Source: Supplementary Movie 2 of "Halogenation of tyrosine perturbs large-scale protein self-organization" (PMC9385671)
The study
The authors use genetic code expansion to put halogenated tyrosines at one position (Tyr222) of FtsZ, a bacterial cell-division protein that polymerizes and hydrolyses GTP. They test how this affects the protein's activity and its self-organization outside cells.

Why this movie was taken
It mixes unmodified protein with a variant carrying 3,5-dichloro-tyrosine (Cl2Y) at position 222. There are no cells: purified FtsZ-YFP-mts (FtsZ fused to yellow fluorescent protein and a membrane-targeting sequence) is placed over a flat supported lipid bilayer, with 0.5 µM total protein, 4 mM GTP and 1 mM Mg2+; GTP starts polymerization. Green is YFP fluorescence, seen by TIRF microscopy, which detects protein at or near the membrane. Both proteins carry the same YFP, so colour cannot tell them apart. Five panels, left to right: 0%, 25%, 50%, 75% and 100% Cl2Y protein. Images about every 3 s; each panel's printed clock runs from 0.00 to 14.95 min. Scale bar 3 µm.

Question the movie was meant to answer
Does the proportion of Cl2Y protein affect the pattern FtsZ makes on the membrane and how it changes over time?

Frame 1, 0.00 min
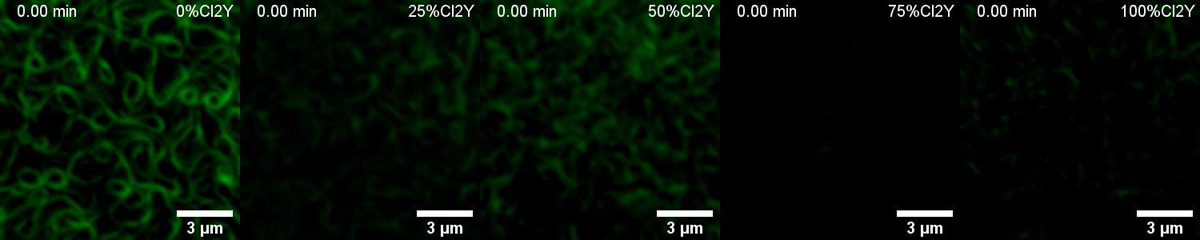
FtsZ is a bacterial tubulin relative whose subunits bind GTP and join head to tail, with each GTP pocket completed by the neighbouring subunit, so assembly itself switches on hydrolysis. Here the mts helix anchors the filaments to the bilayer and YFP reports membrane-associated protein. In other reconstitutions, filaments treadmill, gaining subunits at one end and losing them at the other, and curved filaments gather into rotating rings about 1 µm across, but only at intermediate surface density (PMC5979038). Tyr222 lies between the protein's two domains; bulky substitutes there cut GTPase activity by 70 to 95%, whereas removing only its hydroxyl does not (PMC7986231). Two chlorines add bulk and acidify the phenol, so they could alter GTP turnover, assembly or both. Mixing asks whether variant subunits change the collective pattern.

Unmodified FtsZ has already organized: curved bundles form a network, with several closed rings of roughly 1 µm, so assembly evidently began before this panel's clock started. At 50% Cl2Y, the membrane carries a patchy mat of shorter, curved polymers without clear rings; at 25% a similar mat is fainter. The 100% sample shows sparse short pieces, and the 75% membrane is almost bare. Because recruitment does not fall steadily with Cl2Y content, differences in start time or local coverage may contribute. A single frame cannot show treadmilling or turnover.

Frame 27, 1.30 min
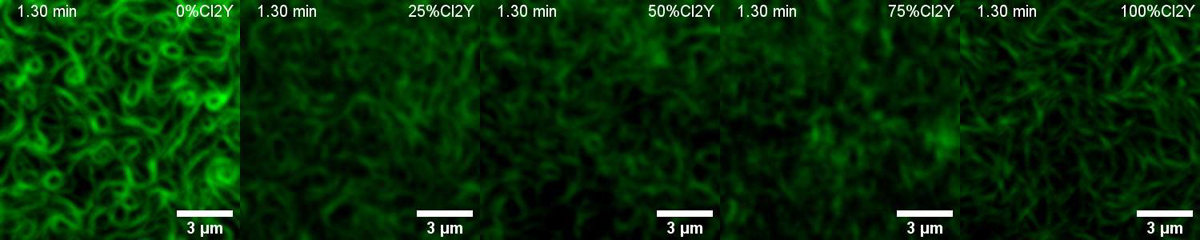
FtsZ is loading onto the membrane in all five mixtures, with assembly outpacing loss while GTP is plentiful. Unmodified bundles thicken and fill the gaps between them, and their signal more than doubles. Several rings keep their places for over a minute while the links between them remodel: one open loop gives way to a long, straighter bundle joining a ring, and a compact cluster grows into a broad swirl. Such stable rings amid shifting links would suit continual subunit exchange.

The 75% membrane goes from bare to a patchy mat, mostly within the first minute, and pure Cl2Y protein builds a crowded field of short, fairly straight, separate polymers. This supports different start times as one reason for the uneven first frame, and shows that Cl2Y-FtsZ can assemble at the membrane. Its lack of rings suggests altered curvature, length or lateral contacts. The 25% mat thickens about fourfold. The 50% mat hardly gains for the first half minute, then nearly doubles, so it too is still recruiting protein rather than only rearranging. The mixtures' hazy texture could mean mobile, loosely bundled filaments or softer focus.

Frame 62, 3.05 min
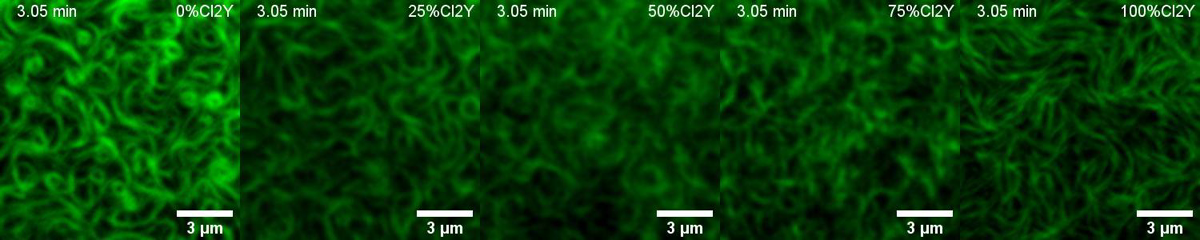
FtsZ polymers are now being reshaped while every membrane still gains protein. Unmodified FtsZ fills the gaps between bundles, and some rings are impermanent: one elongated closed loop opens into a C-shaped arc by about 2.2 min, then loosens into longer arcs, while a neighbouring ring survives and another fills its hollow centre. The broad swirl is moving: brightness variations travel round it clockwise at roughly 30 nm/s, within the 20 to 34 nm/s reported for treadmilling rings of this construct (PMC7986231, PMC5979038). Treadmilling of curved filaments therefore probably drives it.

Pure Cl2Y protein changes most in order. Its short, separate pieces give way to longer, gently bent polymers lying side by side in local streams, still without clear rings. Growth, end-to-end joining or packing-driven alignment could each contribute. Chlorination therefore permits extended polymers, making lower curvature or altered lateral contacts likelier explanations for the missing rings than shortness alone.

The 25% and 75% mixtures now show curved strands, and the 75% mat evens out. The 50% membrane gains protein and carries hooks, coils and a closed loop by 3.05 min, so half-and-half protein can still curl, although haze blurs its detail.

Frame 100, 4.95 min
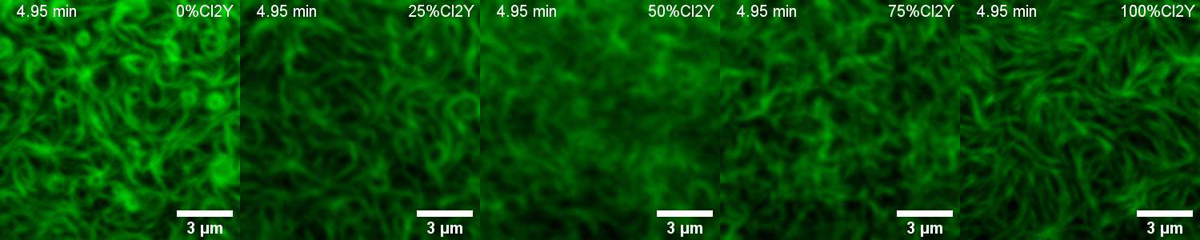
Unmodified FtsZ has reached a plateau, while every mixture containing Cl2Y protein is still loading. From about 3.5 min unmodified coverage barely rises, so gain and loss are nearly balanced there; over the same interval the other membranes brighten by about a fifth to a third. Unmodified bundles stay curved, several compact rings and swirls persist or re-form, and the large swirl keeps turning clockwise at about 25 nm/s.

Pure Cl2Y polymers pack more densely into gently bent streams, with local alignment preserved throughout but still no clear rings. That contrast at high coverage weakens sparse loading as the reason for their absence and favours altered curvature or lateral association.

The 75% mixture is the most visibly restless: one fairly straight strand stands out at about 4.0 min, keeps its place at 4.3 min and is gone by 4.65 min, while the patchy mesh remains. Subunit loss, breakage or sliding into neighbouring bundles could each explain this; in rings of this construct subunits stay about 11.5 s (PMC5979038). The 25% mixture gains curved strands and small loops. At 50% the mat becomes more uniform, but hooks and a small loop still show through the blur.

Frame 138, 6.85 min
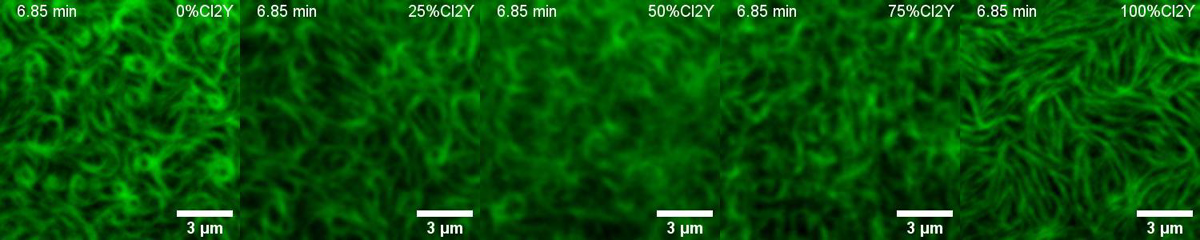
The mixtures now differ in how they load and in how long their structures last. Unmodified coverage is flat, whereas the 25%, 50% and 75% membranes gain roughly a tenth and pure Cl2Y protein about a quarter, so variant-rich polymers are still accumulating. Pure Cl2Y strands lie in denser streams that meet at angles. These streams keep their local direction for nearly two minutes, as expected if crowded, gently bent filaments align and bundle; apparent thickening of single strands follows repeated refocusing. Subunits could still be exchanging inside them.

The 75% mixture behaves differently: a straight strand appears by 5.25 min, persists at 5.6 and is lost by 5.9, and the surrounding mesh is redrawn faster than in any other panel. After one minute, pattern similarity is about 0.3, against 0.5 to 0.7 elsewhere. A minority of unmodified subunits therefore goes with a less persistent pattern, perhaps because mixed filaments break, turn over or bundle differently, although the two proteins might also polymerize separately.

Unmodified FtsZ keeps its curved network, where one dense swirl opens into a clearer ring. Closed rings and hooked strands occur at 25%, and hooks and a coil emerge from the haze at 50%, so curling survives partial substitution.

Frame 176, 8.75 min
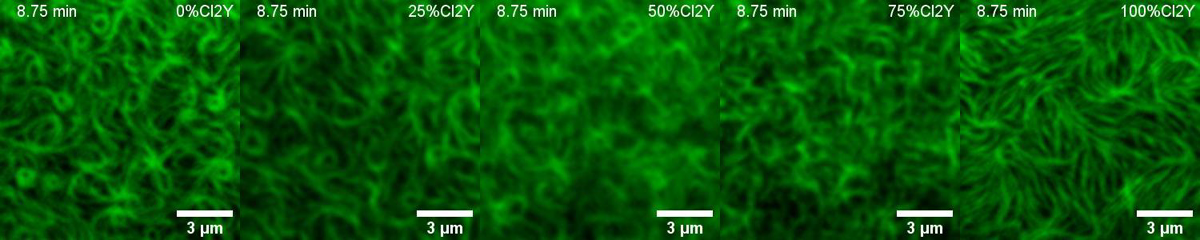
FtsZ polymers keep being rebuilt, but only the unmodified membrane is near a steady state. The 25% sample gains little, whereas the 50%, 75% and pure Cl2Y membranes each brighten by roughly a tenth. Remaining GTP therefore probably still supports both growth and exchange. In the unmodified network, the large swirl thins into a ring with a clear hollow centre without leaving its place, still turning clockwise at about 25 nm/s, and another ring that opened the movie also holds its site. A small ring becomes distinct elsewhere by 8.1 to 8.45 min and lasts to the end of the interval. Subunits flow while the ring as a structure endures.

At 25% Cl2Y, separate arcs and several small rings stand out, strengthening the case that minority substitution permits ring closure. A closed loop of about 1 µm is also visible at 50% around 8 min. In the 75% mesh, a dense junction builds from about 7.5 min, peaks near 8.45 min and then shrinks as neighbouring strands change, including a new hooked one. Filaments may converge there by lateral capture, then separate or lose subunits.

Pure Cl2Y polymers keep their ringless streams, packed more closely and with local directions little changed.

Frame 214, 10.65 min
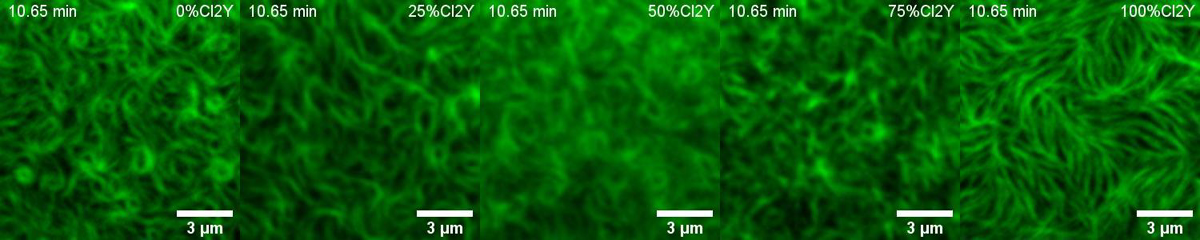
Loading is slowing in the Cl2Y-containing mixtures, though the pure variant still gains about a tenth, and the samples separate by how long their order lasts. Several unmodified rings keep their places throughout while another becomes distinct by about 10.35 min, so rings still form and survive in a crowded, finer network.

At 75% Cl2Y, short strands line up by 10.0 min into a long, bent track, which has broken into pieces by 10.35 min, leaving compact bright patches by 10.65. Filaments probably associate laterally or end to end, then lose subunits, break or slide apart; patches could be overlaps.

Pure Cl2Y streams keep their bends and meeting points for nearly two minutes. Their strands sharpen at 9.7 min, soften, then sharpen again along the same paths, which is refocusing rather than bundling. Individual strands are replaced about as fast as in the unmodified network, yet local direction is better preserved. Mutual alignment despite exchange thus explains the streams at least as well as slow turnover.

At 25%, a small ring is lost and longer, wavy bundles become prominent, so that ring was impermanent. At 50%, small closed rings are visible through the haze by 10.65 min.

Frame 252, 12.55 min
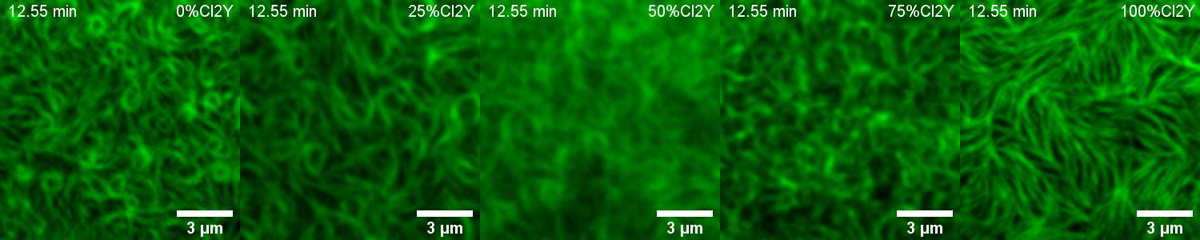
FtsZ keeps rebuilding its polymers, now at roughly steady coverage in every sample, so GTP is probably still sufficient for assembly. The 75% Cl2Y mixture still turns over its pattern most visibly: its compact patches disperse by 11.3 min, when a straight strand appears. That strand keeps its place to 11.9 min while the branch at its foot switches sides, then is lost by 12.25, leaving a bright patch nearby. Local exchange of filament contacts, with subunit loss or breakage, would fit; treadmilling direction within these strands remains unresolved.

Pure Cl2Y protein retains ringless, aligned streams, including the fan-like meeting points already present before this interval. Individual strands within them change over a minute while the local directions largely remain. Crowded filaments can probably exchange and realign locally without losing collective order.

One unmodified ring opens or collapses by about 11.6 min, while others endure, fainter, and small rings recur. At 25%, hooked strands and a small loop become prominent again, so curling recurs rather than steadily declining. At 50%, the haze remains, but small closed rings stand out at about 11.65 min and one persists to 12.55, so ring closure is possible at that ratio too.

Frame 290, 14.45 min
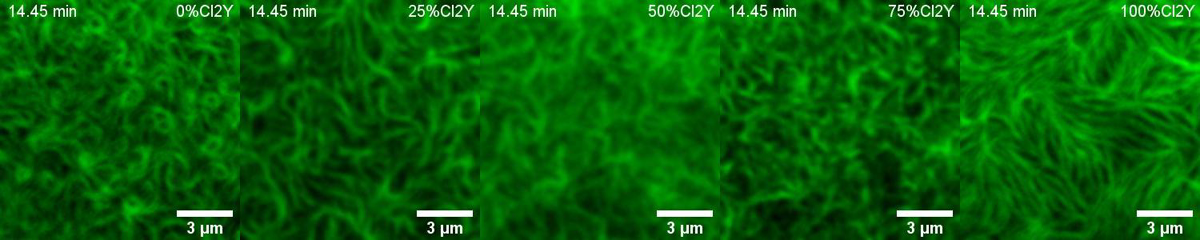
FtsZ is still assembled in all five mixtures nearly 15 min in, without net loss from the membrane, so GTP is probably not yet limiting. Pure Cl2Y polymers keep their streams, but local order is reworked within them: the oval gap enclosed by upright strands, present for several minutes, becomes narrower and tilted, and a patchy bright segment beside it becomes a long, smooth bundle by 14.15 min. Lateral capture and sliding could do this without dissolving the surrounding alignment.

The 75% mixture again builds order that does not last. Compact patches give way to longer strands at 13.8 to 14.15 min, which are mostly short, hooked pieces by 14.45. Residual unmodified subunits may interrupt bundling, but separate polymerization of the two proteins remains possible.

Unmodified rings lose contrast, partly through softer focus, but one present from the first frame and the ring derived from the large swirl still hold their places at 14.45 min. A ring's site can thus outlast its roughly half-minute rotation many times over. At 25%, a loop gives way to wavy bundles. At 50%, a sharper view from about 13.2 min reveals hooked and wavy strands beside a small ring, supporting curling at that ratio.

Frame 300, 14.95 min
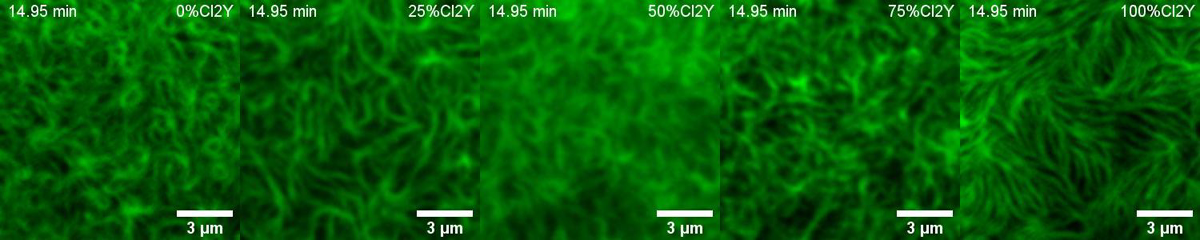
FtsZ ends the movie still assembled in every mixture, and this last half minute changes local contacts more than overall pattern. Pure Cl2Y polymers hold their streams, the oval gap and the bright bundle beside it, although signal falls by about a quarter across the panel. Most of the field dims by 30 to 40% while one edge hardly changes, and strand paths and fine contrast remain. A change in illumination or focus therefore explains it better than filaments peeling away, although some protein loss can't be excluded.

In the 75% mixture, hooked pieces give way to a compact patch by about 14.6 min, which by 14.95 is a junction with strands radiating from it, so contacts reorganize within tens of seconds. Unmodified FtsZ keeps small rings in a fine network, 25% keeps wavy and hooked strands, and 50% keeps curved strands within its haze.

Overall, composition does affect the pattern: unmodified protein curls into rings, some lasting from start to end, pure Cl2Y protein aligns into streams whose local direction endures for minutes, and 75% remains restless. Whether GTP turnover or filament mechanics causes this can't be read from these images.

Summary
FtsZ subunits bind GTP and polymerize, and the mts helix holds the polymers on the bilayer, where curvature, lateral contacts and crowding arrange them. In other reconstitutions, GTP hydrolysis drives treadmilling (PMC5979038); here the clearest unmodified swirl turns clockwise at about 25 to 30 nm/s, consistent with it. At 0.00 min unmodified FtsZ already forms curved bundles and rings of roughly 1 µm, whereas the 75% membrane is almost bare and pure Cl2Y protein forms sparse short pieces. By 3.05 min every mixture has loaded, and Cl2Y polymers have lengthened into gently bent, side-by-side strands. Unmodified coverage plateaus at about 3.5 min; Cl2Y-containing samples keep gaining, and between 5 and 14.4 min pure Cl2Y signal rises by about 70%. Some unmodified rings open or fade, but at least two keep their places for most or all of the movie. Pure Cl2Y polymers keep ringless streams with local rearrangements. At 25% and 50%, hooks and small rings recur; at 75%, strands and junctions come and go within tens of seconds. All mixtures remain assembled at the end, so GTP is probably still sufficient. The late dimming of the pure Cl2Y panel is more likely optical.

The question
Yes for the pattern, without a simple dose response. Unmodified protein curls into rings, 25% and 50% retain hooks and small rings (8.1, 8.75, 11.65 min), 75% forms a restless mesh, and pure Cl2Y protein aligns into ringless streams (3.05 to 14.95 min). Dense coverage at both ends makes sparse loading an unlikely reason for the missing rings. Local filament direction after one minute is best preserved in pure Cl2Y streams (similarity about 0.8, against 0.6 to 0.7 unmodified) and least at 75% (about 0.25). Individual strands, however, last no longer in pure Cl2Y than in unmodified FtsZ, so the streams' endurance need not mean slow turnover. Starting coverage and focus differ, and there is one field per mixture; the pure samples are the same recordings shown in Supplementary Movie 1. Changed GTP turnover cannot be separated from altered curvature or bundling.

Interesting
First, pure Cl2Y streams meet at fan-like points and around an oval gap, resembling liquid-crystal alignment, and much of this layout is recognizable from about 5 to 14 min. Straight, stiff FtsZ mutant filaments also order this way (PMC10709145), and a mutant with reduced GTPase leaves such defects unresolved (PMC11473364). I am confident of the alignment, less so of the mechanism. Electron microscopy of filament curvature and GTPase assays would separate stiffness from turnover.

Second, the 75% mixture lacks both clear rings and lasting streams and is redrawn fastest, so it is not simply intermediate. Mixed filaments may be interrupted, or two polymer populations may interfere. Confidence is moderate, because noise, focus and loading differ. Labelling each protein with a different fluorophore would show whether they copolymerize; FRAP and single-molecule lifetimes would measure exchange.

Third, unmodified ring sites can outlast the subunits thought to pass through them: subunits of this construct stay about 11.5 s in rings (PMC5979038), yet one ring site lasts nearly 15 min. Meanwhile its network becomes finer and lower in contrast at constant coverage. Filament reorganization, bleaching or focus could contribute, so confidence in the fining is low; focus-locked imaging and varied protein density would test it.

